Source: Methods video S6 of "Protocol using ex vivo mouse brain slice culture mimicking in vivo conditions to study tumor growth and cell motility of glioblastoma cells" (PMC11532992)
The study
A protocol in which fluorescently labelled human glioblastoma cells, mixed with extracellular matrix gel, are injected into the cortex of 400 µm coronal mouse brain slices kept on transwell membranes, then imaged to measure colonised area and single-cell motility.

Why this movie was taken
It illustrates manual tracking of individual GFP-labelled tumour cells with the ImageJ plugin MTrackJ. Single panel, greyscale. Bright signal should be tumour-cell GFP: the caption speaks of green fluorescent cells but also says brightfield view, whereas the frames look like fluorescence. Coloured circles, lines and numbers 1-15 are overlaid tracking marks, one colour per selected cell; the colours are not fluorescent markers. Cell line, genotype and treatment are not stated for this movie (the protocol's tracking example uses LN-229 cells). The protocol images every 2 h for 24 h at the end of culture (day 10), but this file has 25 frames, so its interval is uncertain. No clock or scale bar; scale unknown.

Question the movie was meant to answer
How, if at all, does the position of each selected cell change over time in the slice?

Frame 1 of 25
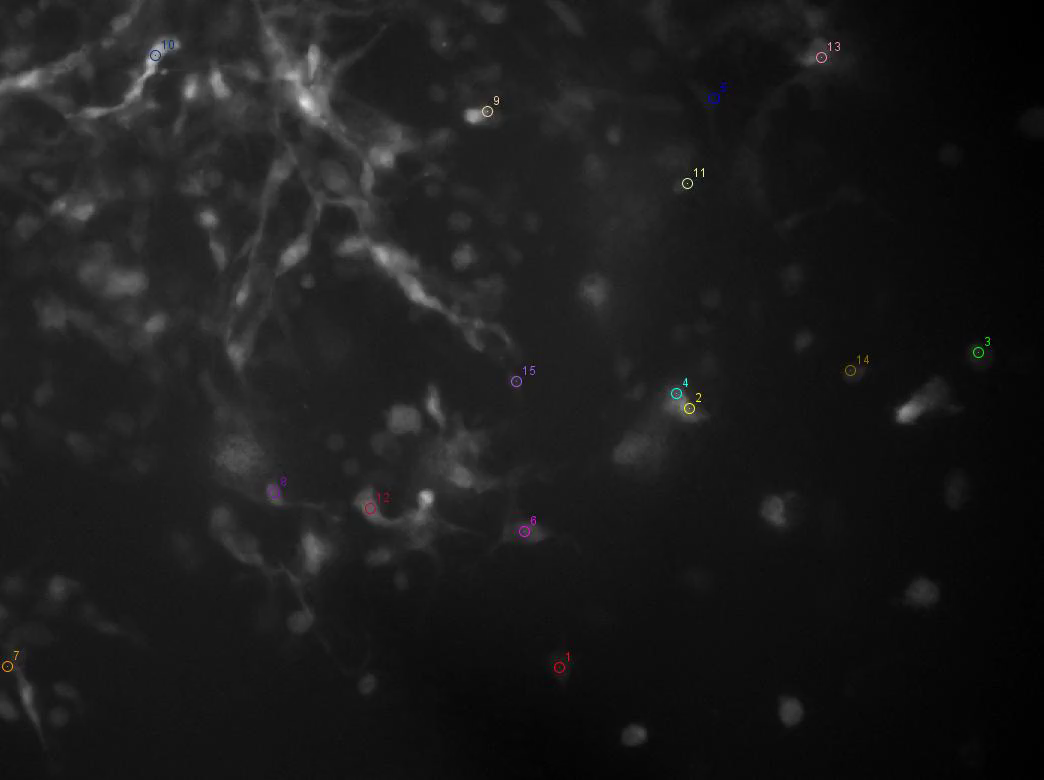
Human glioblastoma cells, made visible by what is most likely their GFP, are spreading through a living slice of mouse cortex, and the tracking asks which of them actually relocate. The host neurons, glia and vessel remnants are unlabelled, so the dark areas are probably tissue rather than empty space. In other studies, glioma cells invade brain by extending a thin leading process, gripping matrix or vessel walls through integrins, then using actomyosin contraction to squeeze the nucleus forward, often in bursts separated by pauses.

The population already has two forms. In the dense region, spindle-shaped cells lie end to end in branching cords, their swollen bodies joined by thin processes. The cords may follow former blood vessels, or the cells may simply be aligned on one another; without a vessel marker this stays open. Farther out, cells are sparse and many are rounded, which could mean pausing, dividing, dying or poorly attached cells. Cell 6 and the neighbours of cell 12 extend fine processes, as expected of cells exploring or anchoring. Blurred cells probably lie at other depths in this thick slice, so movement in depth could pass as fading. The fifteen selected cells sample both regions, but one frame shows only shape and position, not motility.

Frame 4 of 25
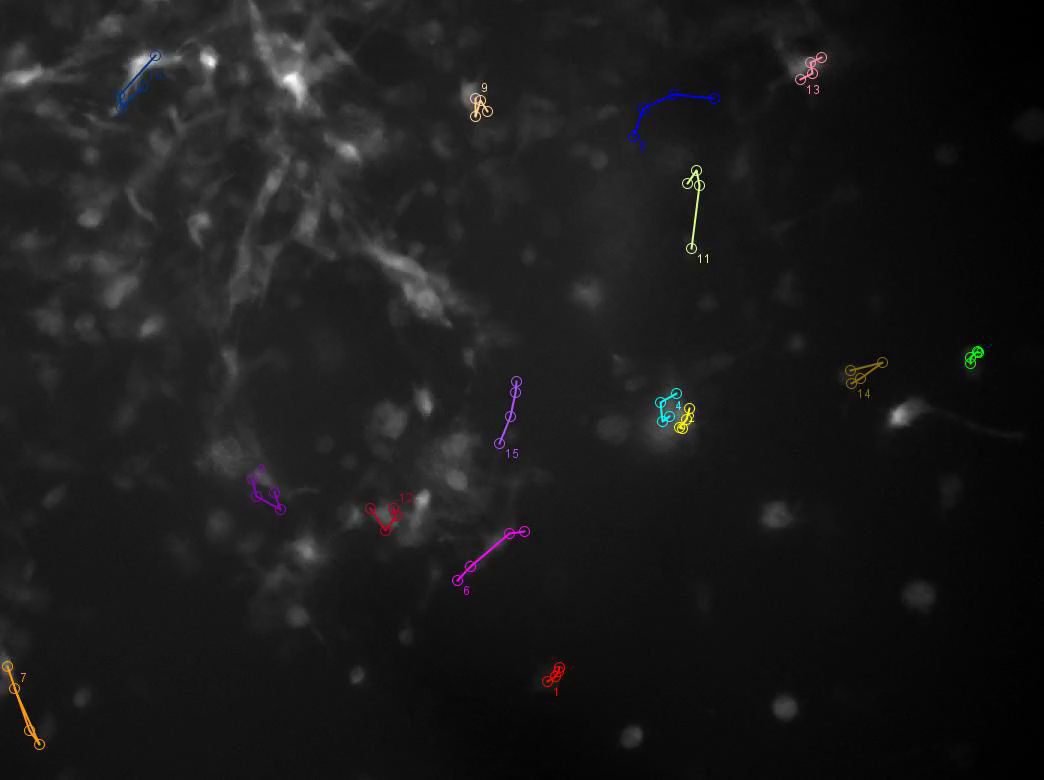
The tumour cells have split into movers and near-stationary cells, but a step of the mark is not always a step of the body. Cell 6 stretches a process away from its body; the mark's longest step then runs out along that process, while the body follows only part of the way and stops. This fits the leading-process mode described earlier, probably with actomyosin contraction behind the nucleus driving the short advance. Cells 5 and 15 keep a more consistent course. Cell 7 runs out and then nearly returns, so its path greatly exceeds its net displacement. Cell 11 jumps after hovering, and a faint body appears where none lay before, which favours a burst over a mislink.

Cells 1, 2, 3 and 9 stay local, and untracked rounded cells in the sparse region barely shift, so slice drift cannot explain the long tracks. One small rounded cell near 6 does travel. An untracked cell near 14 extends a long thin process while its body holds still: probing is not yet relocation.

The cords keep their general layout while their cells rearrange; the one pointing toward cell 15 loses its slender tip and becomes blunter, perhaps through retraction or cells detaching.

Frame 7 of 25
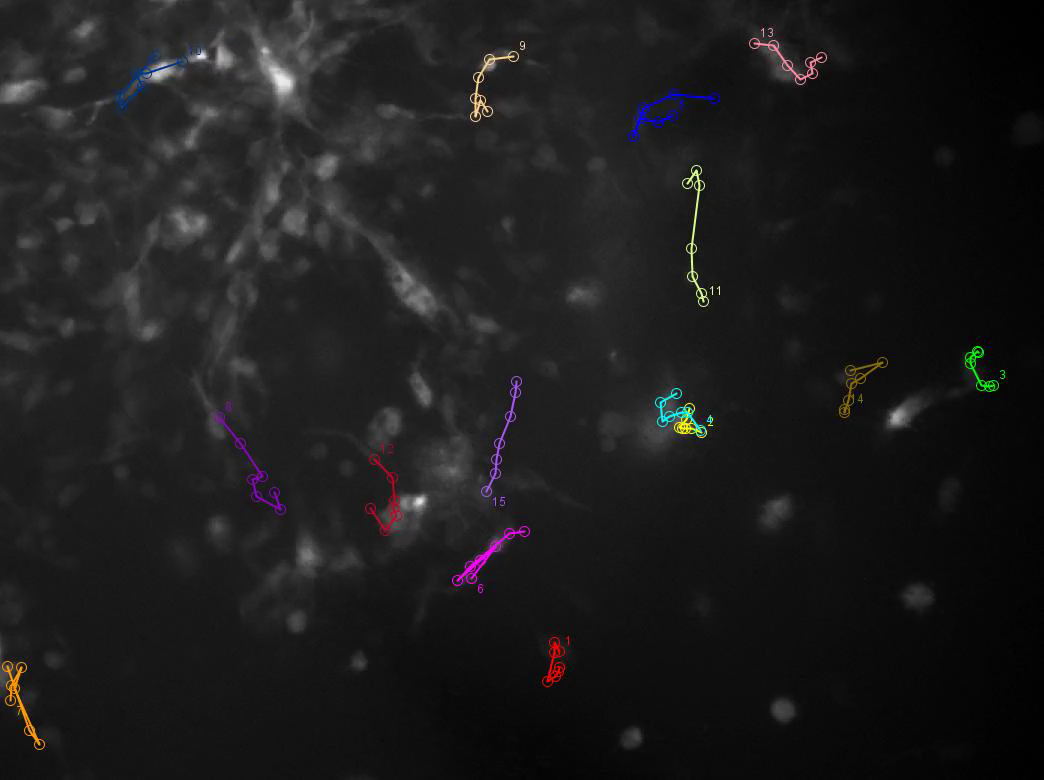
The tumour cells are switching between pausing and travelling, so mover and stationary look like temporary states of individual cells. Cell 8, which had circled locally, elongates and takes two long steps toward the lower end of the nearby cord, its bright body moving behind a thin process. That fits a newly polarised leading edge, perhaps guided by contact or a shared substrate. Cell 9, earlier listed as staying local, also sets off, while cell 3 makes one short move and settles.

Other cells only probe. Cell 6's mark returns to its bright body and runs out again along the same process, but the body hardly moves, so this is a process lengthening and shortening rather than the cell going back and forth. Track 12 leaves the bright clump where it began and starts along a thin strand reaching toward the neighbouring cord, with no compact body at the mark.

Cell 5 doubles back, 15 holds its course, and 11 continues onward with shrinking steps. The tracks of 2 and 4 meet, so their identities are now less secure.

The untracked cell near 14 loses its long process and later extends another toward cell 3, its body barely shifting.

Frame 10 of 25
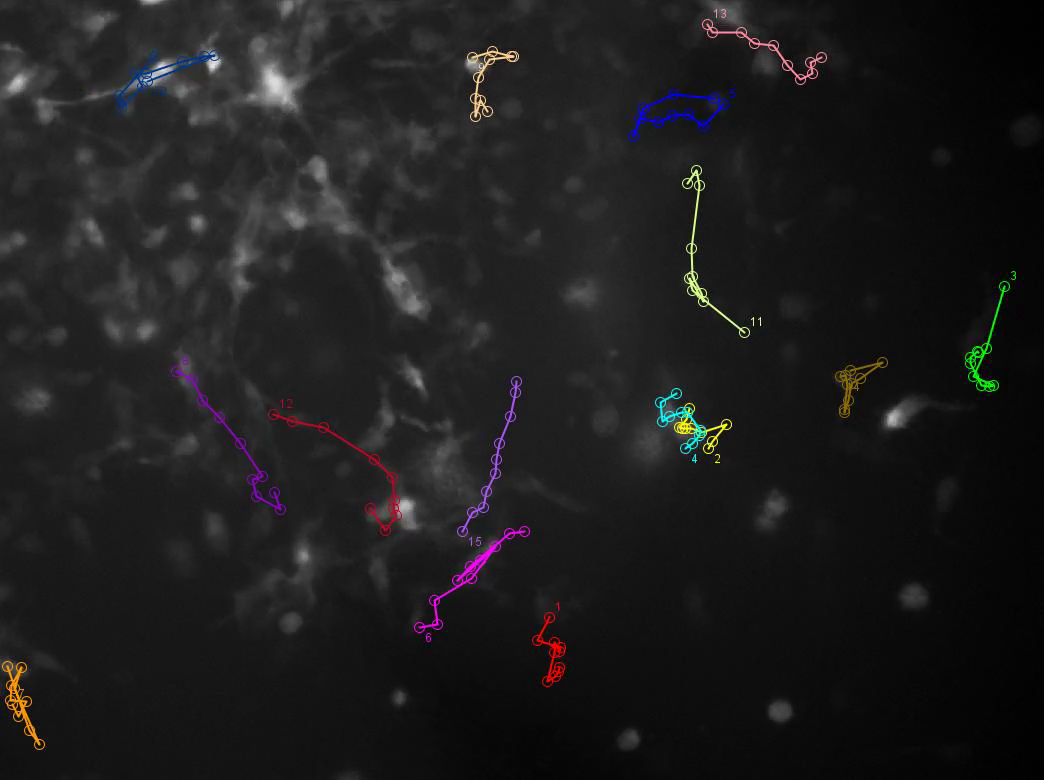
The tumour cells are reaching farther than their bodies travel. Track 12 takes its longest step along a thin strand that briefly spans the gap between its starting clump and the cord's lower end, but no compact body arrives with it and the bright bodies remain in the clump. A long process is therefore in place, though part of the strand could belong to a cord cell. Cell 3's long step is similar: the mark lands at the tip of a new process while the body shifts much less.

Cell 1, until now local, does move bodily, spreading a broad front ahead as it leaves. Cell 8 slows and passes beside the cord, so contact with the cord's tip does not look like its target; cell 10 doubles back. Track 6 leaves its line for an elongated neighbour already lying there, while the original bright strand stays behind, so its identity is now doubtful. Track 11's long step ends with no visible body, heading for a faint cell that was there from the start: a mislink is likely.

A small untracked rounded cell below track 6 shifts steadily without a clear process, whereas most other rounded cells barely move. Roundness therefore does not guarantee immobility, whether this is amoeboid crawling or passive displacement.

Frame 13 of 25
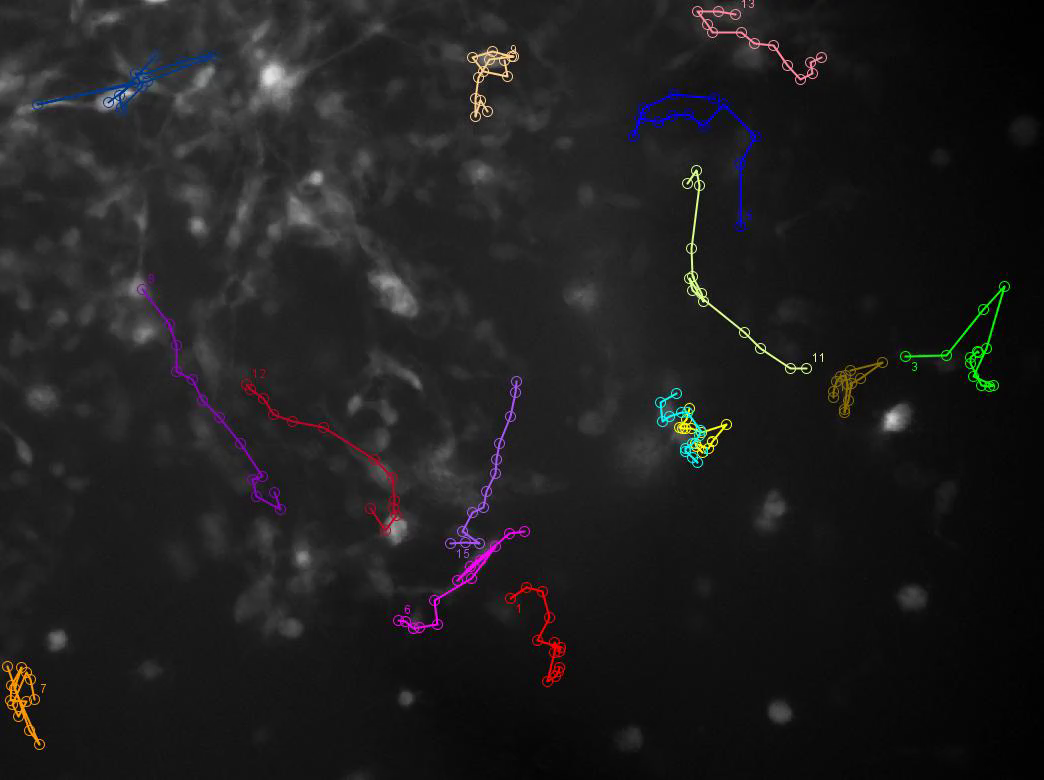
The tumour cells exchange roles again. Cell 1 carries on along a curved path, and cell 15, the steadiest mover, turns sideways and reverses. Cell 5's route runs out of its back-and-forth zone, ending on a long step, although that step ends where a small faint cell already lay, so a switch is possible. Such turns probably reflect loss of one leading edge and polarisation of another.

Cell 3 shows this directly: it withdraws the process it had just extended, its body becomes compact, and it sends a new process toward cell 14, its body starting to follow. Mark 12 nearly stops at the far end of its strand, while a body emerges from the clump at the strand's base. Track 6 slows on its doubtful neighbour.

Track 8 lengthens toward the dense region and ends on a bright body with a thin strand ahead of it, as leading-process migration would produce. However, an elongated cell remains behind the last step, so a switch of identity is possible.

Cell 10's long excursion is not body movement: the mark jumps along its process and returns while the bright body stays nearby. The untracked cell near 14 retracts its process and becomes compact without relocating, so another probe ends without travel.

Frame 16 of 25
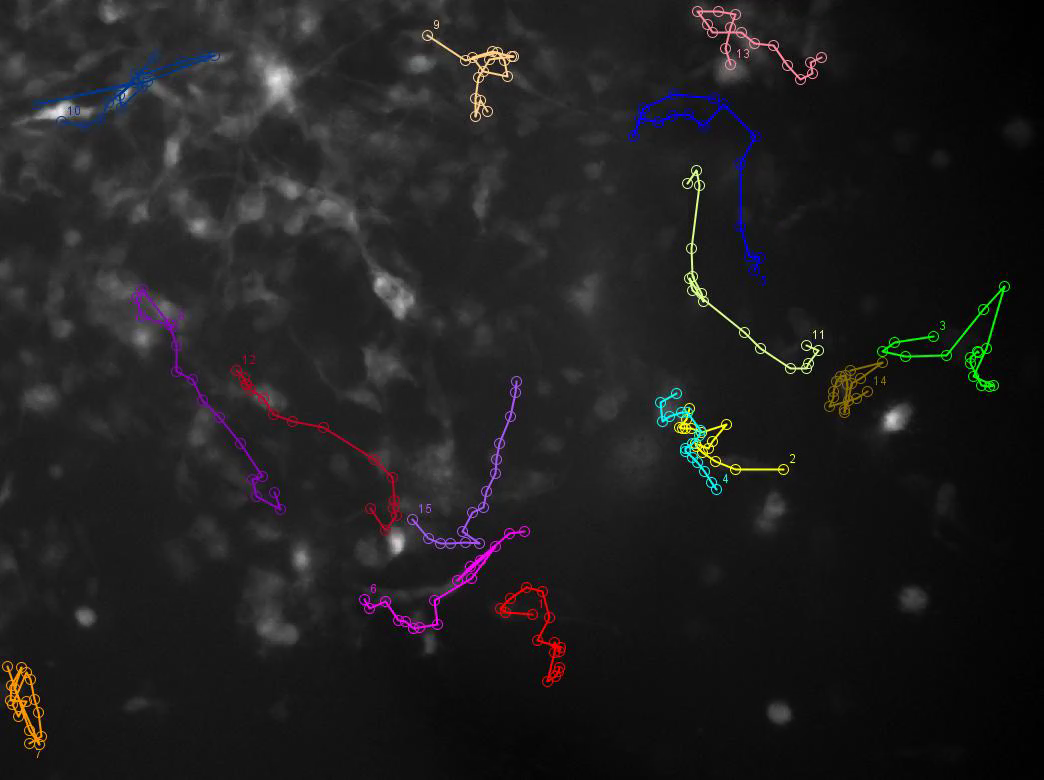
The tumour cells now turn anchored processes into real travel. Cell 12 is the clearest case: its mark hardly moves, but the body at the base of its strand elongates, slides along it and by frame 16 is a compact body just behind the mark. It covers about an eighth of the field width in two frames. In other studies glioma cells move this way, with process extension, then nuclear advance driven by actomyosin contraction at the rear (PMC5293275). Cell 10 repeats the sequence: its outstretched process thickens, then the bright body shifts along the same line over the next two frames. Cell 3's body also follows its process before turning back.

Cell 2 leaves cell 4 with lengthening steps, a spindle-shaped body trailing its mark, so it was not a permanent resident, although their earlier identities remain uncertain. Track 6 reaches the front of a long strand lying along its earlier route, perhaps the original cell 6 stretched out. Cell 9 makes one long step after hovering, and 15 resumes travel. Cells 1 and 11 turn back and 5 stalls. Cell 8's mark also reverses, onto a dim elongated body, keeping the suspected identity switch open.

An untracked rounded cell in the sparse region, swollen and dimmer one frame earlier, fades and is gone by frame 15. It may have died or detached.

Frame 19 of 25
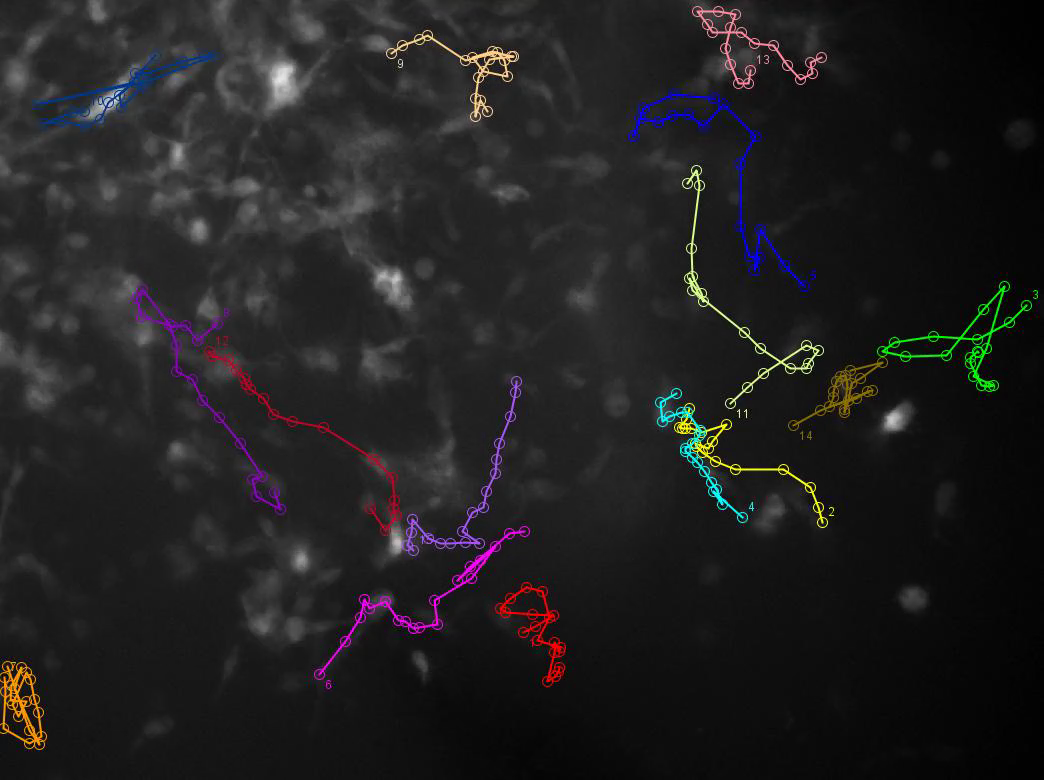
The tumour cells go on switching between stretching and contracting. Near track 6 the long strand along the former route loses its rear end, and a compact body appears at its front, as expected when rear adhesions release and the cell shortens. The mark meanwhile runs ahead with lengthening steps along a new process, and the body does not follow it yet. Cell 12's body reaches its mark, completing its translocation.

Cell 14, which had circled one spot, seems to leave with lengthening steps. However, only a faint thin strand lies along that route and no body appears at its end, so this is probably a process.

Cell 10 qualifies the process-then-body sequence: it briefly extends a forked tip, but its body shifts the opposite way and the tip disappears. Protrusion without firm anchorage would give no traction. Cells 5 and 11 leave their turning points, 4 moves steadily away, 15 stalls, and 3 runs back outward until it is too faint to see.

Two untracked rounded cells vanish. The bright one above track 7 disappears within one frame. The other swells and dims, then leaves only specks, while a rounded neighbour stays unchanged. That pattern suggests membrane rupture and loss of GFP rather than a focus change, though no death marker confirms it.

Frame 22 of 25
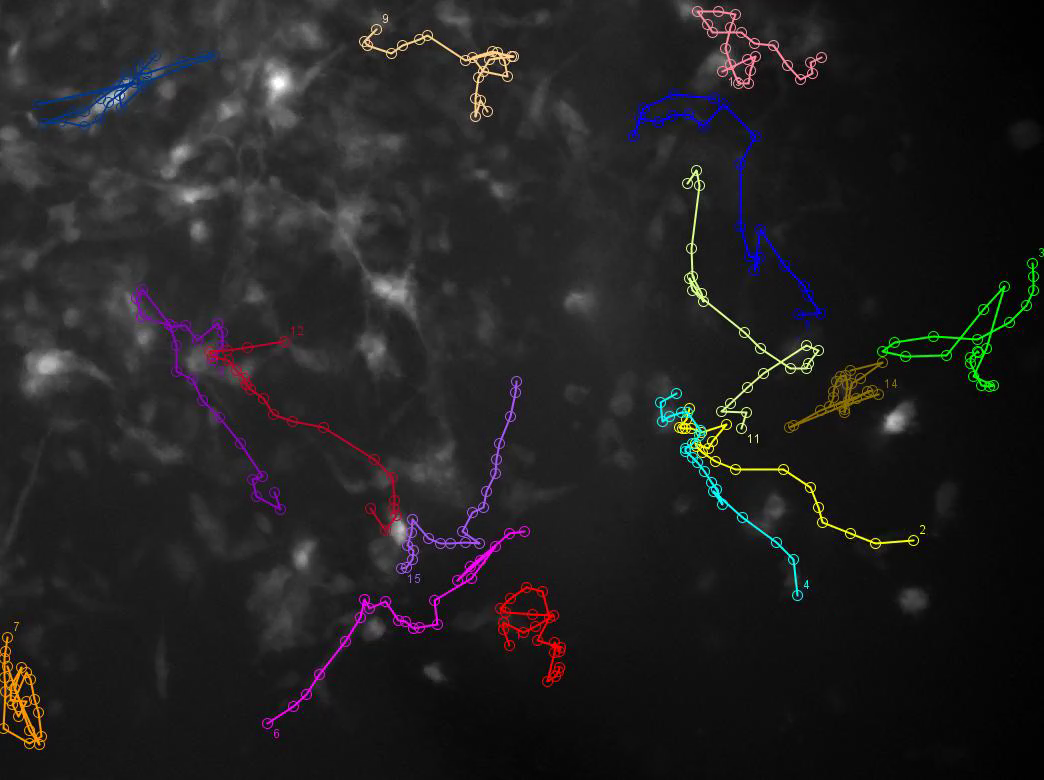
The tumour cells keep changing direction, and some departures prove to be only reach. Mark 14 pauses and then returns in one long step to where it had circled, as a withdrawn process would make it do. Mark 6 still advances along a thin, branched process while the compact body stays behind it, so this cell is exploring rather than travelling. Cells 2 and 4 instead keep moving outward on separate paths, their faint bodies following close behind the marks, as polarity maintained over several steps would produce. Cells 5, 9 and 11 turn.

Track 12 leaves its resting place with lengthening steps just as track 8 arrives there. However, a compact body remains at that place, and 12 ends beside an elongated body already lying ahead one frame earlier. The two identities have probably been mixed at this crowded spot, or the mark has again moved out along a process.

At the edge of the dense region, an untracked cell appears elongated, then becomes compact and bright while keeping a tapered process pointing inward. Its body may be contracting toward an anchored process, although a focus change could add to the brightening.

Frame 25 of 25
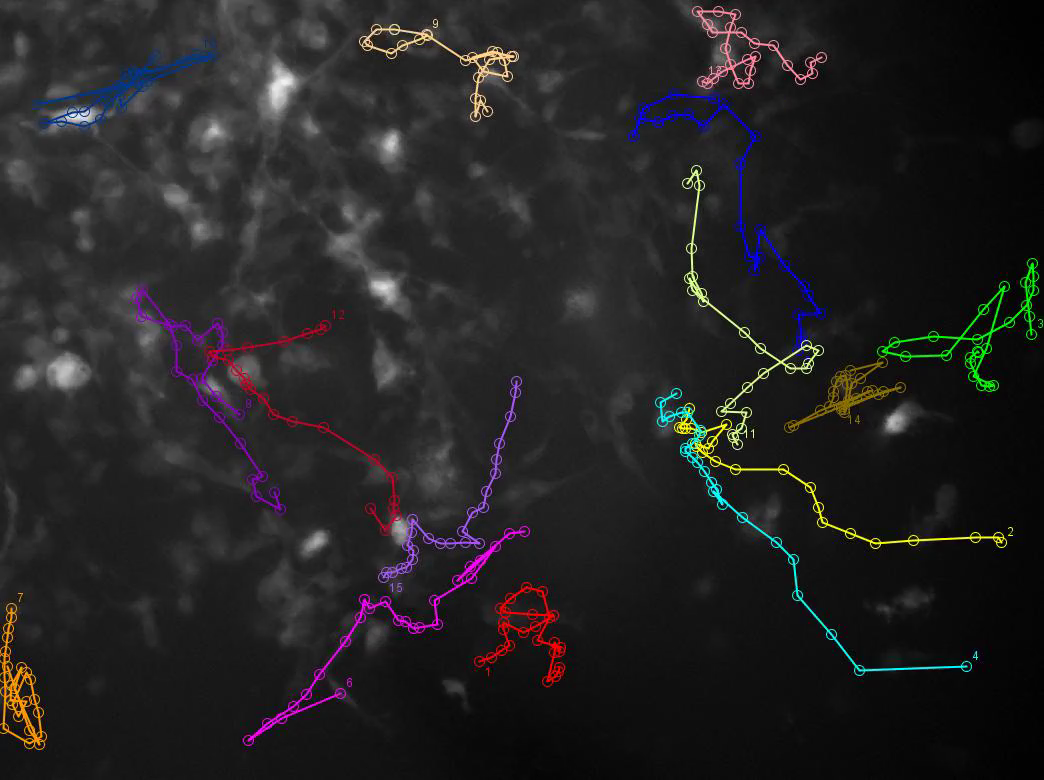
The tumour cells finish as intermittent walkers with no shared direction. Cell 4 ends by stretching a long process sideways: its final mark, the longest step, sits near the tip, while the body has moved about a third as far. Cell 2's mark runs ahead and nearly stops, but its body lies well behind it, so that reach brought little travel. Mark 6 turns back onto a thin strand while the compact body on its route stays put. Cell 10's bright body slides back along its usual line as its mark goes the opposite way, so the track has probably lost it. Cell 9 loops back, 8 retraces its route outward, 12 slows and 14 makes another brief excursion.

The untracked cell with the inward process shifts its body toward it, then rounds up as the process disappears. This supports contraction toward an anchored tip; no division is seen. The untracked cell beside 14 extends a process again without moving. A long-persistent rounded cell beyond track 4 sends out lobes, then becomes ragged with a piece apart and loses signal without travelling: blebbing and dying is more likely than re-spreading.

Overall, most tracks end away from their start, but turning and process reach make the paths much longer than body displacement. Uncertain links, hidden depth movement and the unknown interval preclude reliable speeds.

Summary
Human glioblastoma cells invade this mouse brain slice individually and intermittently. In other studies, glioma cells extend a leading process and then advance the nucleus by actomyosin contraction, giving saltatory movement (PMC5293275); several cells here fit that sequence. At frame 1 the cells form branching cords, with sparse and often rounded cells beyond. By frame 4 some travel while others stay local, but these states prove temporary: 8 and 9 set off by frame 7 and 1 by frame 10, while 15 reverses by frame 13. Cell 12 shows the clearest cycle: a long process by frame 8, then the body sliding along it between frames 14 and 17. Cells 10 and 3 do the same over shorter distances. By frame 18 the strand on track 6 loses its rear and a compact body forms at its front. Cells 2 and 4 make the longest late outward runs (frames 16-25). Three untracked rounded cells vanish between frames 13 and 19, two after swelling, and another becomes ragged at the end, so some tumour cells are probably dying. Meanwhile the cords give way to more scattered cells. The imaging interval is uncertain, so only frame times are secure.

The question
Partly answered. All fifteen marked positions change, but very unequally. Between frames 1 and 25, marks 4 and 2 gain the most net distance (about 0.38 and 0.33 of the field width), followed by 5, 11, 6, 15 and 12; marks 3, 7, 10 and 14 finish near their starts despite long paths. Marks often sit on a process rather than the body, as with 3, 6, 10, 12, probably 14, and the last steps of 2 and 4, so paths overstate body movement. Untracked rounded cells in the sparse region barely shift, so slice drift cannot explain the long tracks. There is no shared direction. Identities are doubtful for 6 after frame 8, 11 after frame 10, 5 near frame 13, 8 and 12, early 2 and 4, and 10 at the end. Without scale or interval, speeds cannot be given.

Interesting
1. The cords lose their outline between frames 1 and 13, and scattered cells occupy the former gaps by frame 25, while a bright hub shifts slightly at first and then stays in place. Cells may be detaching from one another or from vessels. Moderately sure, since focus change could contribute. Test with confocal z-stacks plus vessel and N-cadherin labelling.

2. Cell 10's body shuttles along nearly the same line, and track 7 runs back and forth. They may be confined to physical tracks such as vessel walls or fibres, with polarity flipping between ends. The shuttling is clear for 10, less so for 7 at the field edge; the cause is a guess. Track 6's early retracing is different, a process lengthening and shortening from a nearly still body. Test by labelling laminin or myelin and disrupting integrins.

3. The bright untracked cell beside 14 extends and retracts processes yet hardly moves from frame 1 to 25. Protrusion may be uncoupled from contraction, or its body strongly anchored. The behaviour is fairly certain, the mechanism unknown. Test with live myosin II and paxillin reporters, plus local myosin activation.

4. Two rounded cells hold steady for many frames, then swell, dim and disappear within two frames, while a neighbour is unchanged. Lysis is the likeliest reading, detachment the alternative. Test with propidium iodide and a caspase reporter.

